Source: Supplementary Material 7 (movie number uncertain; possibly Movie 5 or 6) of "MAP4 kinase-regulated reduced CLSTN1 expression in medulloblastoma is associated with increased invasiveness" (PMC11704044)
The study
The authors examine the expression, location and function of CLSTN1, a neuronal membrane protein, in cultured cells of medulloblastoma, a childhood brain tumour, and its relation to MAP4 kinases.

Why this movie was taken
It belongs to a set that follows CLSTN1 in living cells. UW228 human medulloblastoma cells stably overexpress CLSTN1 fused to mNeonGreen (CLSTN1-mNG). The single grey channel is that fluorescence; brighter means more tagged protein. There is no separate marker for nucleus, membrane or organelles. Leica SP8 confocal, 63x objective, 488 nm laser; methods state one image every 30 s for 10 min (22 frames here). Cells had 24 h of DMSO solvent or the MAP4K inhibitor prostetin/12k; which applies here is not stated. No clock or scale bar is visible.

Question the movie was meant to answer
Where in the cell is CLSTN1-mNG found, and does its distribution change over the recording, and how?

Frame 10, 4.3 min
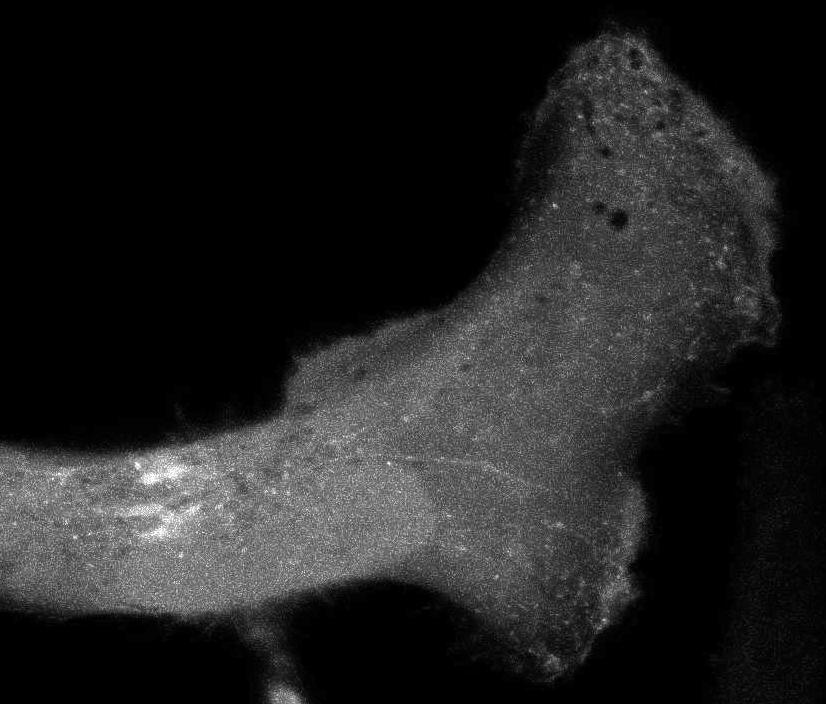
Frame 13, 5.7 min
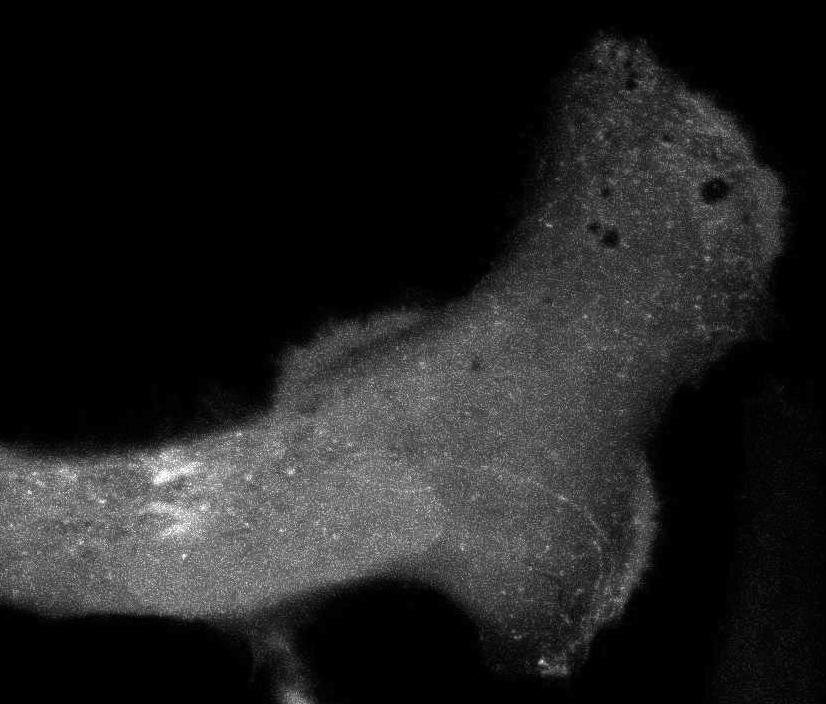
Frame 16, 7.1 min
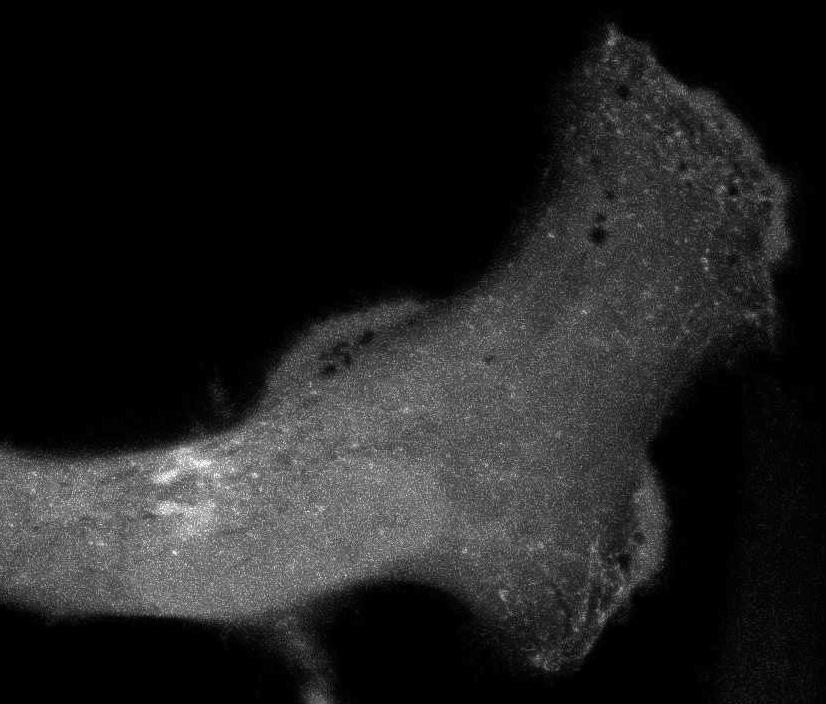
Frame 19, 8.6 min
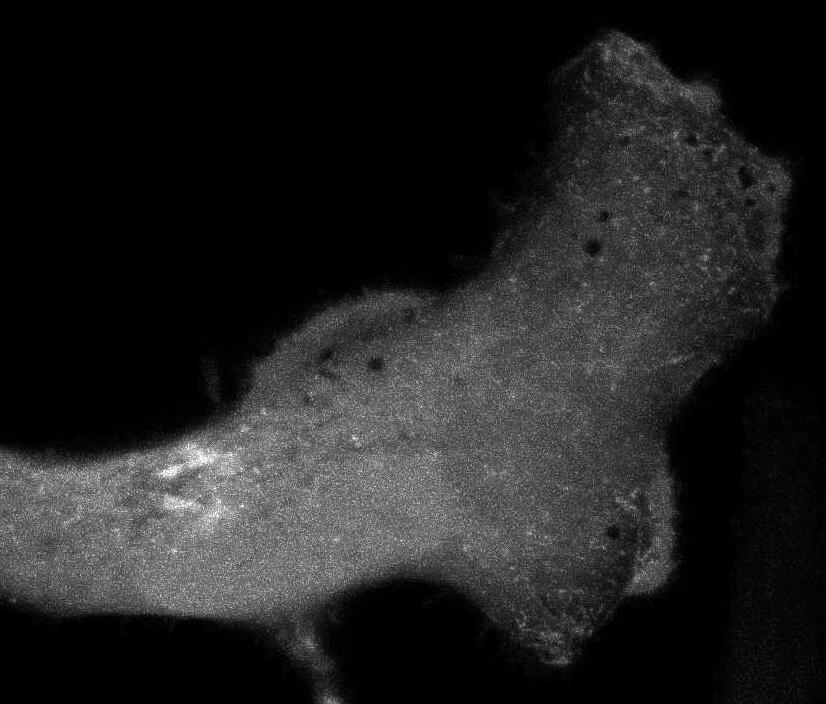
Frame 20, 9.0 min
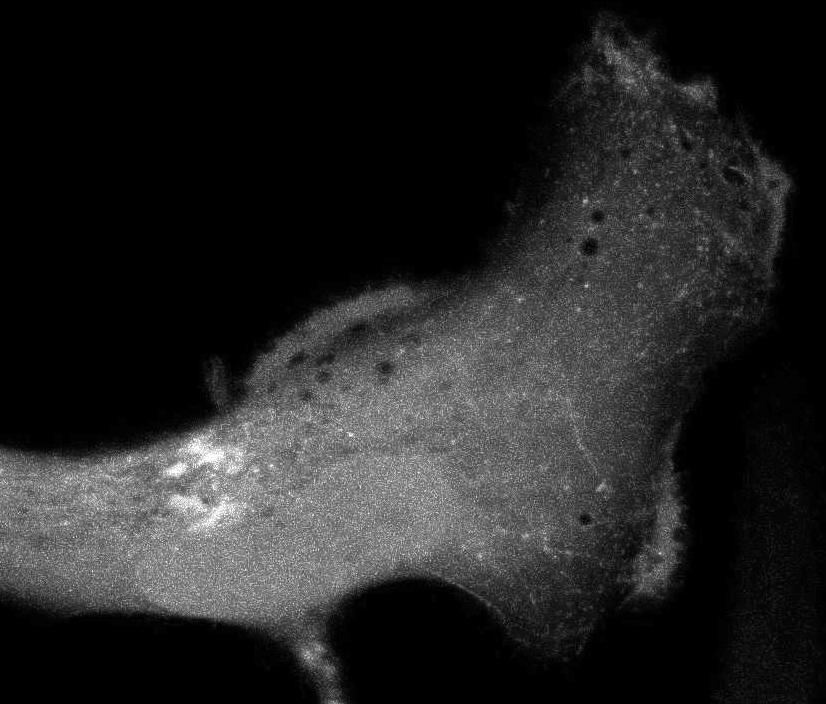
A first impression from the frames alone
A long groove breaks into a row of round vacuoles that cluster, apparently fuse and shrink. A continuous dark groove behind the veil (5.7-6.2 min) gives way at 6.7 min to a row of separate round compartments, then a cluster (7.1), a branched cavity (7.6) and a larger round vacuole (8.1) that is smaller by 8.6 min. Textbook macropinocytosis closes one cup at a time. A row appearing along one groove within about 30 s suggests a linear fold sealing at several points, or a fluid-filled tunnel pearling into beads (inference). All of this precedes the 9.0 min focus step, so that step cannot explain it.

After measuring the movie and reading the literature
Row of fluid vacuoles forms behind cell veil
In two tumour cells of one recording, a short line of tiny dark vacuoles, probably swallowed fluid, appeared within about 30 seconds just behind a thin veil and gave way to one larger vacuole further in, but the dark groove it was thought to come from stayed in place.

Three things speak against the description as written. First, the dark groove behind the veil does not break into the row: with the spots masked it is as deep in frames 15-22 as in frames 13-14. Second, one bead of the row was already in place 30 s earlier. Third, another veil of the same cell, at the lower right, shows a groove in frames 20-22 with no row, and vacuoles there appear singly.

The row itself is real. A thin fluorescent veil spreads from the concave side of this medulloblastoma cell, and at frame 15 (420 s by the parent movie's clock) a line of small, nearly empty round spots lies behind it. None is darker than half its surroundings in frames 10-14; three are in frame 15, and a gentler detector gives 1, 2, 5 and 5 in frames 13-16, with none in a cytoplasm box in those frames. They measure 0.7-1.4 um and sit 0.9-2.4 um apart. The parent file shows the same line, and focus and brightness do not jump. A cluster follows, then a dark body with tails, then a round vacuole about 1.7 um wide, about 1.4 um one frame later and then steady.

In the other cell of the field, four spots line up behind a veil at 210 s and larger round vacuoles lie inward 30 s later. That makes two rows at three veils followed, one event each, in one recording. Dark spots are common in that cell and the line was picked by eye, so chance alignment is not formally excluded.

Seen: aligned dark spots, inward shift, one larger vacuole, one step of shrinkage. Untested: closure, fusion and mechanism, which need dextran, a membrane marker and fast z-stacks. The best reading, about 75%, is ordinary macropinocytosis in which one ruffle yields several vacuoles. In macrophages a single ruffle area frequently makes multiple macropinosomes, and neighbours fuse; early shrinkage and mutual fusion are general. So the premise that the textbook allows one cup at a time does not hold. Tunnel pearling is unlikely: the groove persists and the spacing is short for such a tube (rough). Sealing of one fold at several points remains possible. Fusion is unproven: about 5.0 um3 in the row against 2.4 um3 in the vacuole.

The source paper already notes large label-free endocytic vesicles in lamellipodia; Figs. 2 and 6 do not show this experiment. What is left as new is only the line-up, a geometric variant of a known process.

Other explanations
Percentages for 1 is a sub-version of the best explanation; 2-5 compete with it.
1. Linear fold sealing at several points: about 30%. For: row follows the veil's rear edge, groove seen 60 s before, second event alike. Against: one bead in place 30 s earlier, groove not used up, the lower-right veil has a groove without a row, no closing order visible.
2. Fluid tunnel pearling into beads: about 5%. Against: groove persists; a cylinder holding the estimated volume would have radius about 0.38 um and bead spacing about 1.8 um, below 2 pi R (2.4 um) (rough inference).
3. Pre-existing vacuoles entering focus: about 8%. For: single plane. Against: no global focus or brightness change at frames 13-16, alignment along the veil, a second event.
4. Open pits between veil and body for the row at frame 15: about 10%. The later round vacuole, followed over frames 18-22, argues that at least one closed.
5. Noise or compression: under 2%.

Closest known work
PMC8355319 (opened), nearest: lattice light sheet of macrophages; 'Frequently, a single ruffle area produced multiple macropinosomes', formed near the base of larger ruffles, with tubulation and fusion between adjacent ones. Same: several from one ruffle. Differs: macrophages, 3D, no straight row in passages read. It contradicts the reader's 'one cup at a time'. Left as new: only the line-up along a straight veil base, seen twice.
PMC6304743 (opened): review; shrinkage and tubulation general in early maturation, macropinosomes can fuse with each other; in the amoeba Chaos carolinense vesicles pinch off channels, nearest precedent for the tunnel reading.
PMC4179697 (opened): homotypic fusion of early macropinosomes, blocked by a class III PI3K inhibitor.
PMC5955425 (opened): MAP4K4-dependent dextran uptake in DAOY cells; no rows in passages read.
PMC8203412 (abstract only): premacropinosomes turning into tubules, the reverse.

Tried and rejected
Groove breaking into beads: rejected as worded. Row as a regular outcome of a groove: rejected, the lower-right veil gives single vacuoles and a groove without a row. Pearling: spacing too short for the estimated tube (rough). Focus step, repeated frames: none at frames 13-19. Volume balance as proof of fusion: fails. The LoG detector in MOESM1 gave 9-23 hits per frame in frames 5-12 except where texture was quiet, and the stricter mask gave 1-9 spots per frame across frames 1-22, so the count at frame 8 (5, four of them in line) is not unusual; only the alignment is, and it was picked by eye without a blind test. The strict mask misses vacuoles visible in frames 21-22 of main. Searches for rows, pearling or linear closure found no such description, within titles and abstracts only.

